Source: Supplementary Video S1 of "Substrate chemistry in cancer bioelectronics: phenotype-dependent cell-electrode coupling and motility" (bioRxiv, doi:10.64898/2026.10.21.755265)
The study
The authors culture three human breast epithelial lines of increasing invasiveness on microelectrodes with six surface chemistries, record impedance, and use scratch assays to study migration in two of the lines.

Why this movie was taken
It is the migration assay for the non-tumorigenic line MCF10A (line taken from the caption; not labelled in the frames). Cells were grown to confluence in coated 96-well impedance plates with gold electrodes on a transparent base, scratched with a p10 pipette tip, washed and refilled with medium. Brightfield, no fluorescent marker. Six stacked panels, top to bottom as labelled: Control (uncoated), PLL (poly-L-lysine), Laminin, Fibronectin, PLL + Laminin, PLL + Fibronectin. Images were taken every 30 min; the text describes a 50 h assay, but the printed clocks run from 0 to about 59 h (2d 11h 16m in five panels, 2d 11h 46m in Control). Scale bar 200 µm in each panel. The orange outlines are not explained.

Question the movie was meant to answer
How do MCF10A cells behave around a scratch over time, and does this differ between the six surfaces?

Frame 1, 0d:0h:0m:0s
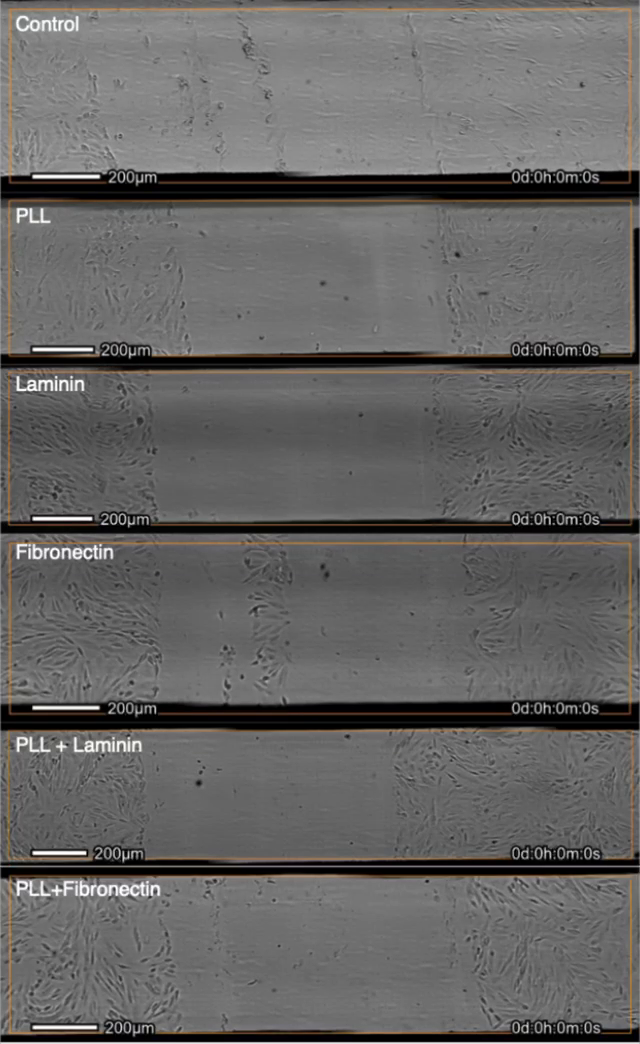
The caption names these cells as MCF10A, a non-tumorigenic breast epithelial line that grows as an adherent sheet, gripping the matrix through integrins and each other through E-cadherin junctions. In other scratch assays, wounding releases a crowded epithelium and activates ERK and Rac signalling, so edge cells extend lamellipodia and pull followers after them, while division adds cells behind. The experiment asks whether the surface changes this response: laminin and fibronectin offer integrin ligands, whereas poly-L-lysine holds cells mainly by charge until they or the serum deposit matrix.

The sheets have just been wounded and no migration can be judged yet. In the five coated wells, dense cells border a nearly bare gap of roughly 0.9-1.0 mm, and their abrupt, ragged margins lack obvious broad protrusions. Most cells are elongated and aligned in swirling streams, clearest on laminin and fibronectin. That is not the cobblestone pattern typical of confluent MCF10A and looks more like the fibroblastic shape reported for MDA-MB-231 (PMC2656544), so the line identity rests on the caption alone.

The starting wounds are not equal: on fibronectin a strip of cells survives inside the gap and could seed closure from within. In Control a dark line of cells marks the far border, but broken rows of cells or remnants cross the near half, leaving only about 0.4-0.5 mm clear, so closure there will be harder to compare. The few dark, rounded bodies in the gaps are probably detached or damaged cells.

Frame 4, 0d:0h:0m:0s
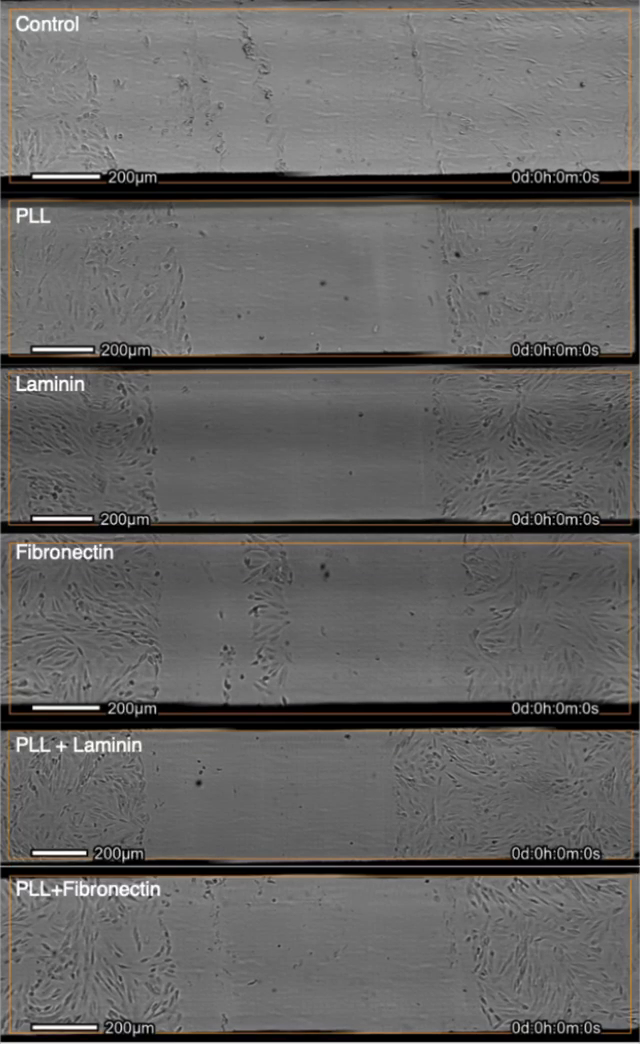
No biological time has passed: every clock still reads zero, and the MCF10A cells in all six wells keep the same positions and shapes. The wound margins, the surviving strip on fibronectin and the rounded bodies in the gaps are all unchanged, so this is the same starting image held on screen.

The stillness therefore says nothing about a lag before migration, how firmly the cells are attached, or any effect of the coatings. In other epithelia, edge cells usually begin protruding within minutes to a few hours of wounding, so with images 30 min apart the earliest response could fall partly between frames. These positions remain the baseline for judging later advance, with Control still the hardest to score.

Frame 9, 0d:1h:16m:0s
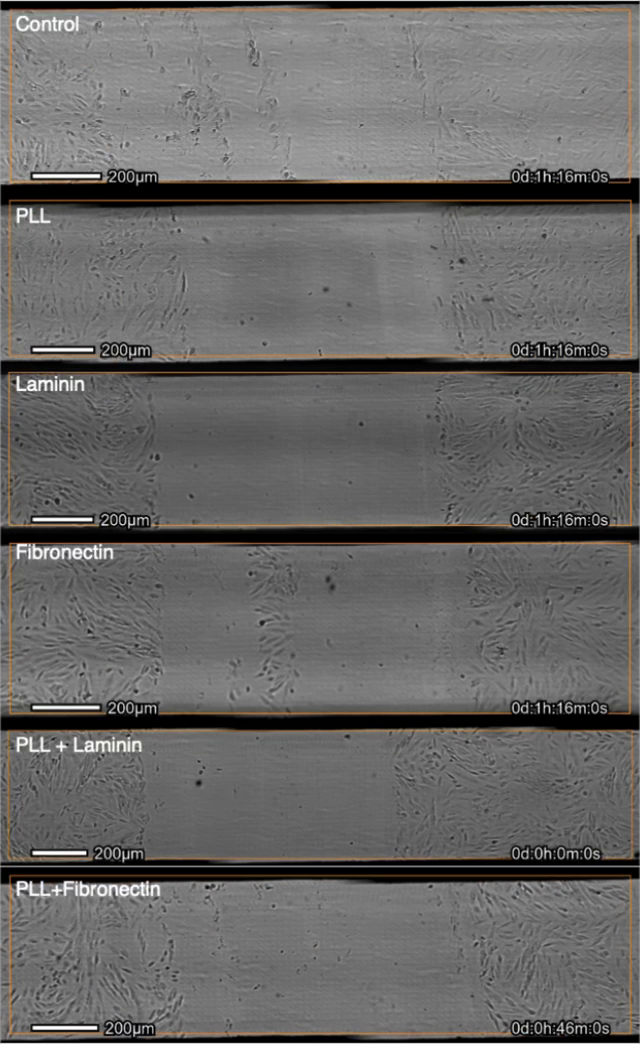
The wounded MCF10A sheets are still in the early phase of adhesion and repolarisation, with no clear collective advance in the first 46-76 min. On PLL, laminin and fibronectin the margins hold within about a cell length, and small shifts of the whole field would hide a shorter advance.

The clearest response comes from cells the tip left behind on fibronectin: the small clump of dark, compact cells beside the surviving strip has become paler and more elongated, and the strip's cells remain attached. This suggests re-spreading, probably as integrins re-engage matrix and actin drives new protrusions, though a focus change could add to the paler look. In Control, a dark cluster of compact cells stands out more, but focus also changed there, so rounding or damage is uncertain.

The wells are not synchronous: PLL + fibronectin is at 46 min and PLL + laminin still at zero, so its stillness is not a coating effect.

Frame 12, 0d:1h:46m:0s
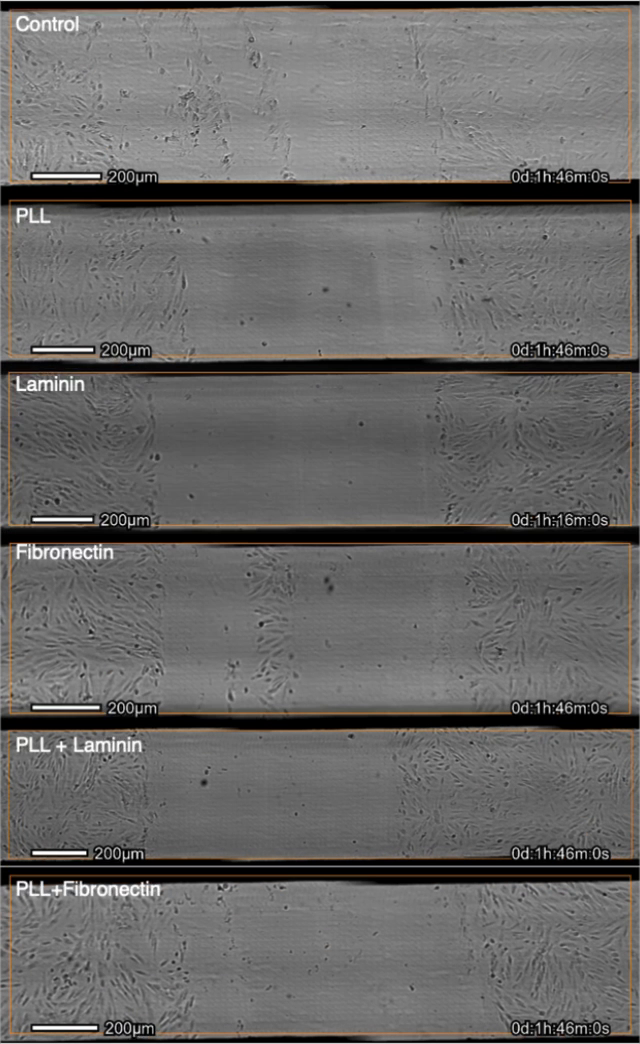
The wounded MCF10A sheets are still holding their edges rather than migrating together, even with the baseline now extended to 1 h 46 min in every well except laminin. On PLL and fibronectin, and in the rows of cells in Control, most cells keep their places over 30 min, while laminin still shows its 1 h 16 min image and adds nothing.

The main change is on PLL + laminin, where the first 1 h 46 min of biology arrives at once. Cells within the sheet have rearranged and changed orientation, yet the margins have moved little beyond a shift of the field, so its cells are motile before the sheet advances. On PLL + fibronectin the apparent edge movement is also mostly field shift.

On fibronectin, the clump beside the surviving strip keeps the looser outline it reached by 1 h 16 min, with its lowest cell still stretched. Its partial re-spreading has therefore held for at least 30 min, although it has gone no further. Edge cells are probably still building polarity and adhesions, which this contrast cannot resolve.

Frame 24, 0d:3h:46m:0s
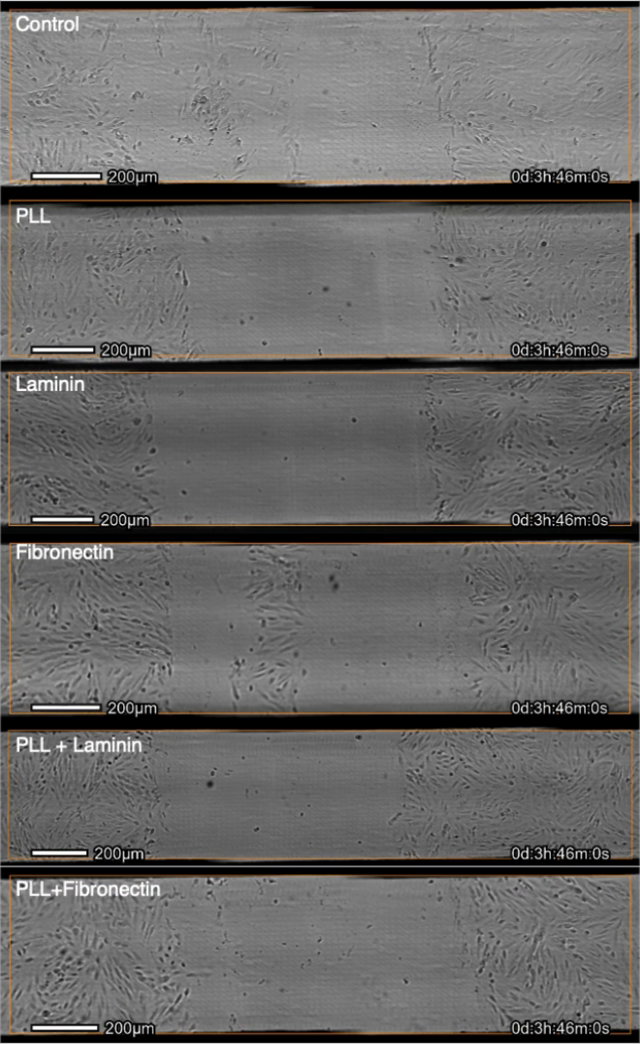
The MCF10A cells appear to be starting to spread into free space, most clearly on fibronectin, where the surviving strip has widened on both sides relative to nearby bodies in the gap. Its cells have lengthened, many lying across the strip toward bare surface, and the strip has gained about 40 µm in total. Having two free edges probably relieves crowding and favours Rac-driven protrusion and traction through fibronectin-binding integrins, though neither can be seen here. The lower clump now contains longer cells, so it is re-spreading too.

In Control, one of the dark, rolled-up remnants in the gap opens out between 1 h 46 min and 3 h 46 min into a row of separate, elongated cells lying flat. The scratch evidently folded living cells rather than killing them, and they now regain their grip and could repopulate the wound from inside.

The main sheets lag. One PLL margin has advanced roughly 30 µm while its opposite margin has barely moved; laminin (whose image spans 2.5 h) and PLL + laminin show at most small one-sided gains, and apparent movement on PLL + fibronectin is mostly field shift. Cells within the sheets keep rearranging, so motility still exceeds net advance. These differences are too small to rank the coatings.

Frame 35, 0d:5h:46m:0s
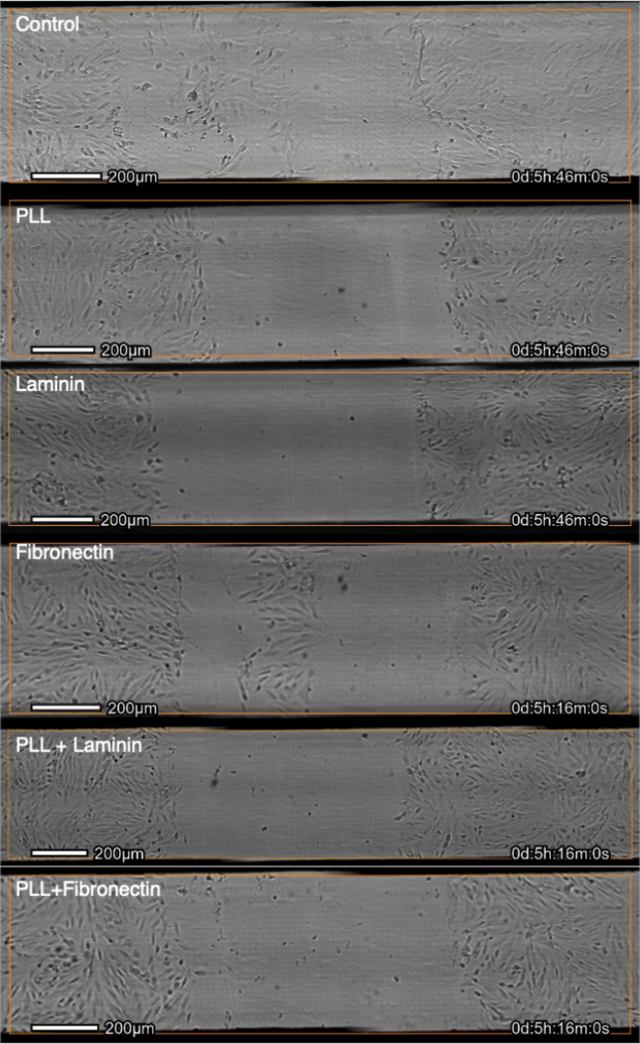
The main sheets are now starting to join the surviving strip in advancing, as edge cells turn their existing motility into slow outward migration. Measured against bodies in the gap, both margins gain roughly 20-25 µm on laminin in 2 h and about 30 µm on PLL + laminin in 1.5 h. The sheets stay continuous behind these edges, consistent with neighbours being pulled along through cell-cell junctions, although no junctions can be seen.

On fibronectin, the strip's upper cells extend toward the nearest sheet, which also creeps forward, so the small gap between them narrows by several tens of micrometres. A short chain of cells now joins the strip to the lower clump, whose lowest cell has stretched into a long, thin shape. The clump itself gains little ground, but its cells are spreading and making contact rather than dying.

PLL margins move mainly with the field, gaining perhaps 10 µm each. PLL + fibronectin seems to narrow slightly, but its sparse edge makes the amount uncertain. In Control, cells that unfolded from the remnants have become separate spindle-shaped cells in the gap. The far border draws into a dark, rod-like line, possibly through compaction or lifting. No ranking of surfaces is yet justified.

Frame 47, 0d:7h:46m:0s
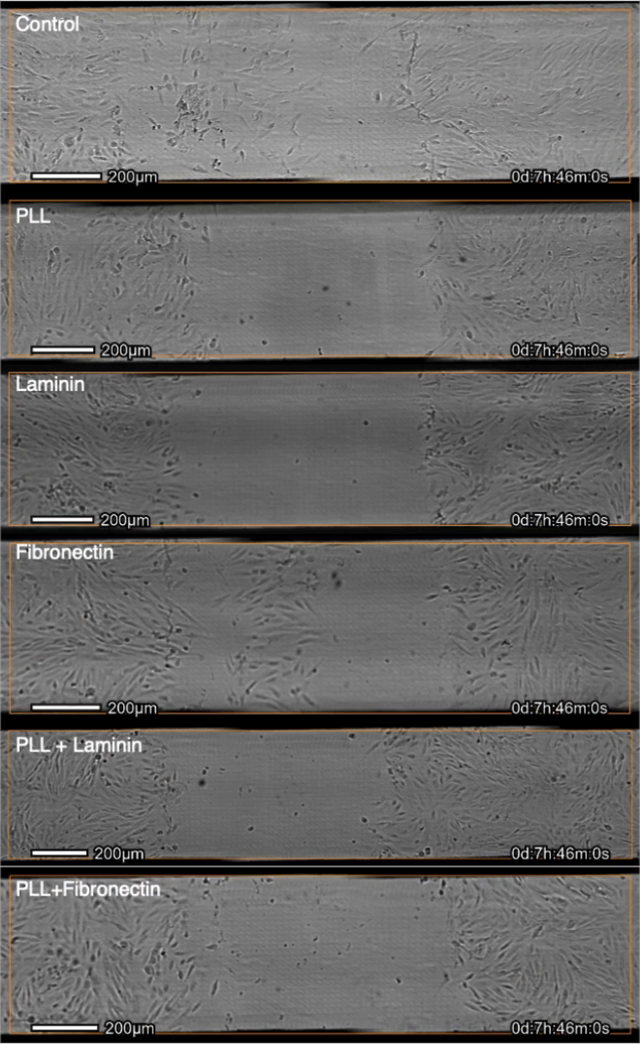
The MCF10A cells on fibronectin have shifted from holding an edge to sending individual cells into free space, and over 2.5 h the near sheet and surviving strip have almost met. Long, tapered cells now lead from that sheet toward the strip, leaving roughly a cell length between them in places, and a small group projects from the far margin by several tens of micrometres. The strip's compact lower row has dispersed into separate, elongated cells, which argues against lasting damage and favours reversible contraction followed by re-spreading. Loosened cell-cell contacts and traction on fibronectin probably contribute.

Elsewhere, advance remains more sheet-like. On PLL + laminin both margins gain several tens of micrometres, and on laminin each margin gains about 30 µm in 2 h. PLL margins move little beyond the field shift, and PLL + fibronectin shows only modest, patchy gains. In Control, the dark border persists, so focus alone is a less likely explanation, while more spindle-shaped cells stand free in the gap. The strip still gives fibronectin a head start, so its near-bridging cannot be credited to the coating alone.

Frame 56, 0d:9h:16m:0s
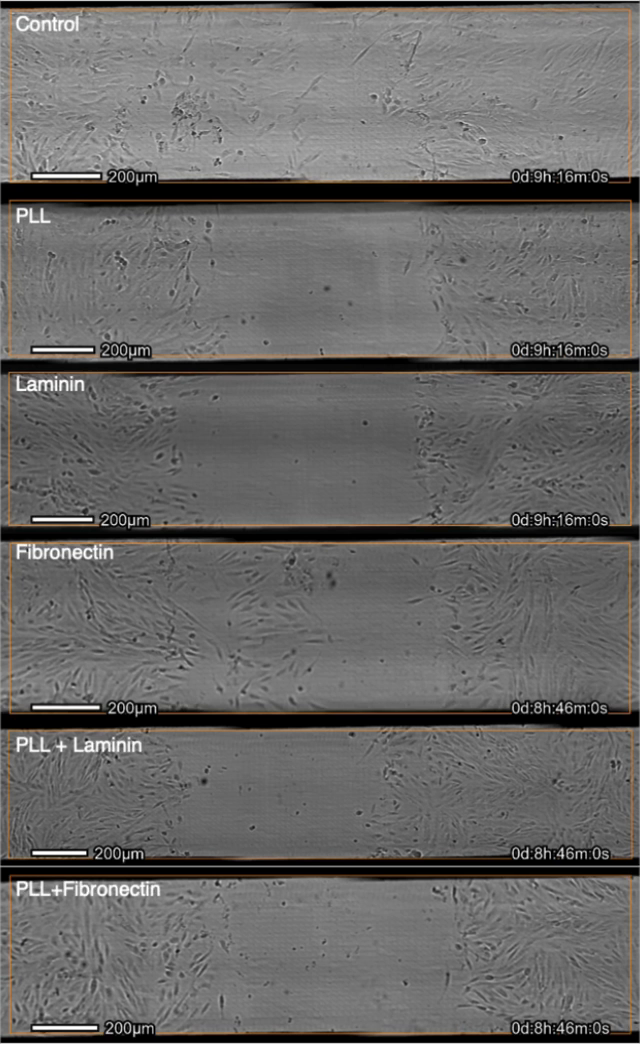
The MCF10A cells on fibronectin are making the first apparent bridge between sheet and surviving strip, by single-cell reach rather than a unified front. By 8 h 46 min, 1 h after the last view, long, thin cells leading from the near sheet extend to the strip's lower cells, some now branched or pointing several ways. That probably reflects protrusions exploring free space and gripping fibronectin, but contact in this contrast does not prove a new cadherin junction. The strip's far side gains little, so bridging is local. A compact, dark body near its top could be a cell rounding for division, contracting or dying.

In Control, over 1.5 h, the lower dark border loosens into separate cells while a rod-like segment persists, and spindle-shaped cells stand out more clearly in the gap. This favours partial re-spreading over permanent damage there.

Laminin margins gain about 15 and 30 µm in 1.5 h. PLL, PLL + laminin and PLL + fibronectin show little net advance despite continued rearrangement, though leading cells on PLL + laminin now stop just short of a dark body that has lain in the gap since the scratch. The last two wells span only 1 h, so their apparent pause does not yet establish slowing.

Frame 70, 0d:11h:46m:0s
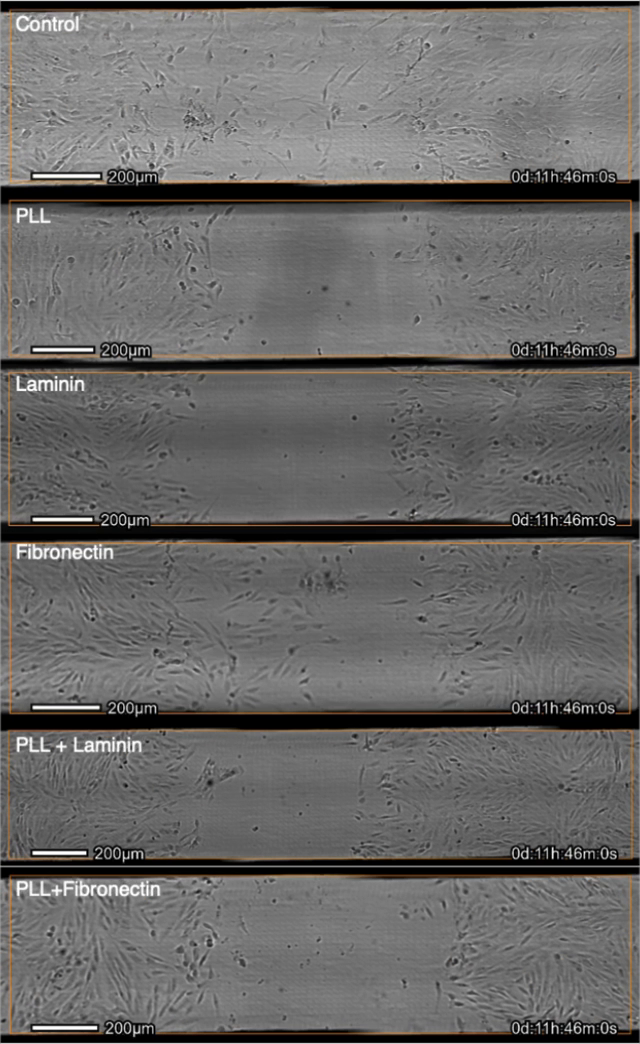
The laminin-containing wells are now advancing by continued migration at their edges, while PLL + fibronectin gains little ground. Both laminin margins move roughly 45 µm over 2.5 h relative to fixed bodies in the gap. PLL + laminin gains about 50 µm on its far side over 3 h. At its near side, edge cells reach a dark body that has lain in the gap since the scratch, gather around it and go past it. Several spread around it and a compact group heads outward behind a broad fan. The group comes from the sheet, and the fan is probably an actin-driven lamella that lets these cells lead.

On fibronectin, the near sheet and strip increasingly intermingle as loosely spaced, elongated cells, and tapered cells also project from the far margin, so bridging has outlasted first contact.

PLL edges advance patchily, with single cells leaving the far margin. PLL + fibronectin instead gathers compact dark cells at both edges, which may be contracting or dividing. In Control, the dark border loosens further and isolated cells occupy most of the gap, although one cluster stays compact.

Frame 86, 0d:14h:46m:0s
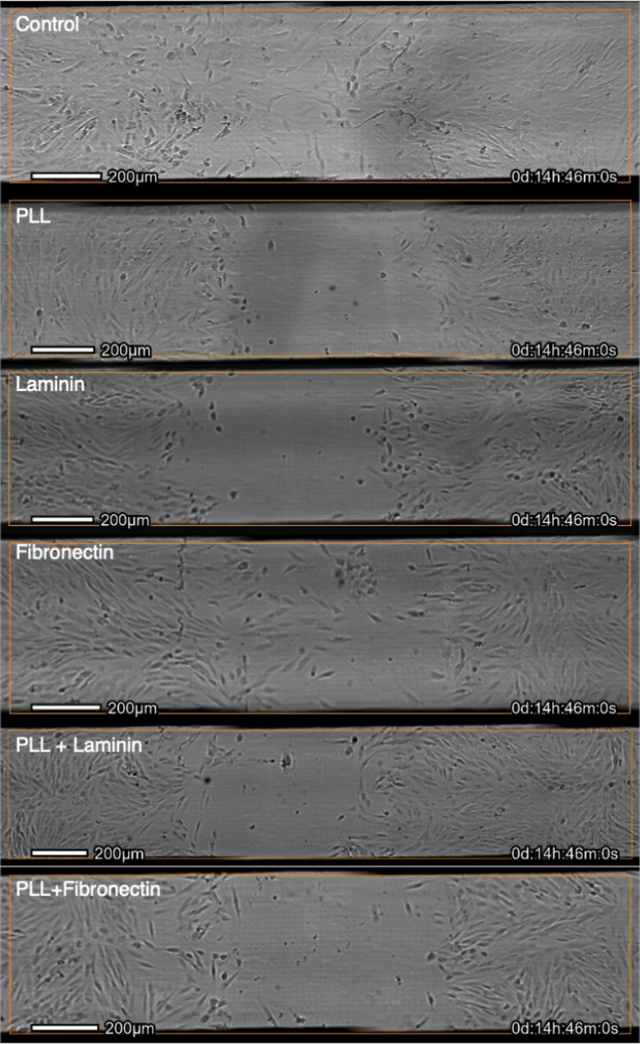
The MCF10A edges are now loosening into individually motile cells in several wells, including PLL + fibronectin, which had barely advanced. There, compact edge cells give way to tapered cells pointing into the gap, and the margins move toward each other, so field shift cannot explain the gain. This favours contraction followed by renewed protrusion for many of them.

Laminin narrows most clearly, its gap falling from about 0.7 to 0.5 mm in 3 h. One margin advances roughly 70 µm and the other sends out a short line of compact cells. On PLL, the near margin gains roughly 50 µm. One elongated cell, already separate in the gap by 12 h 16 min, moves on into the gap, then rounds and nearly stops, perhaps after losing adhesion.

On PLL + laminin, the compact group pulls away from the near sheet and travels about 200 µm into the gap in 3 h, some 65 µm/h. A lamella spreads ahead of it while a thin string of cells trails back toward the sheet. That polarity and steady course suggest active migration by a few leaders rather than drift. The string thins as they go, so the leaders outrun their followers.

On fibronectin, bridging persists and the strip's dark upper cluster loosens. Control keeps filling, with spindle-shaped cells now scattered across its gap.

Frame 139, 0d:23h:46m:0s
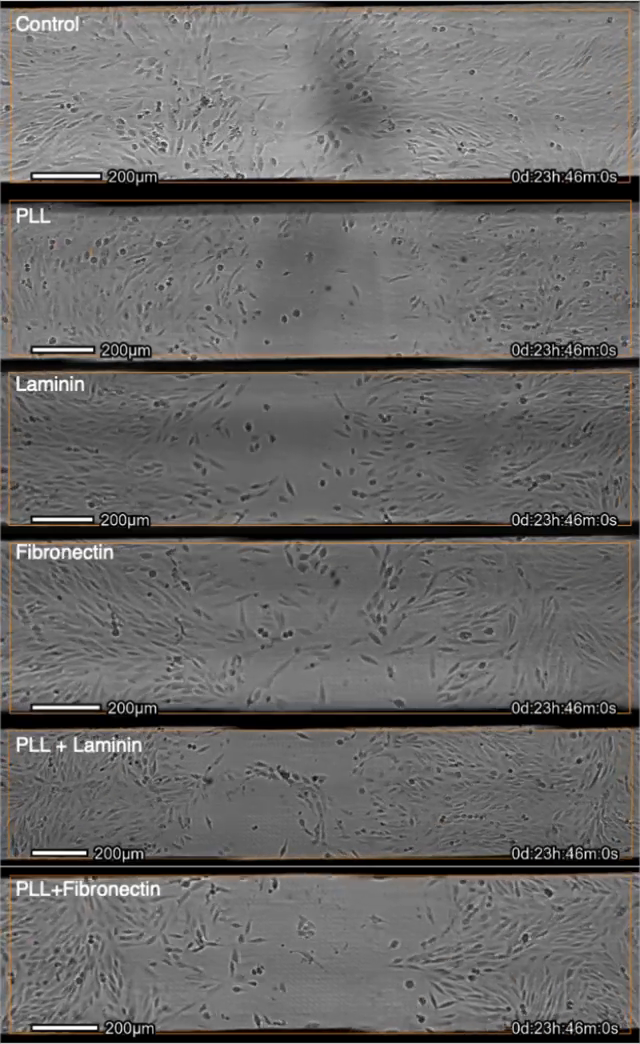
The MCF10A cells on PLL + laminin are now crossing the gap as multicellular strands rather than a straight front. The lead group comes to rest near a cluster streaming from the far edge and appears to flatten and merge there. A second chain grows from the near margin, and by 23 h 46 min chain and stream meet in an arc spanning much of the gap. Followers probably stay coupled by cadherin junctions and use neighbours as a path.

Division now adds cells. On PLL, an elongated cell near the wound edge rounds up at about 20 h 46 min, becomes a tight pair at 21 h 16 min and gives two separate, flattening cells at 21 h 46 min, and others follow the same course. Rounded cells become several times more frequent in this well than at 12 h, so most are probably in mitosis rather than dying. Paired, rounded cells on fibronectin fit the same process.

On fibronectin, the strip's pale cluster unravels into a stream heading to the far sheet, so bridging is now two-sided. Laminin's gap shrinks from about 0.5 mm to 0.2-0.3 mm, with separate tapered cells leading. PLL and PLL + fibronectin each gain roughly 100 µm or more, largely through scattered cells, and Control fills further with spindle-shaped cells.

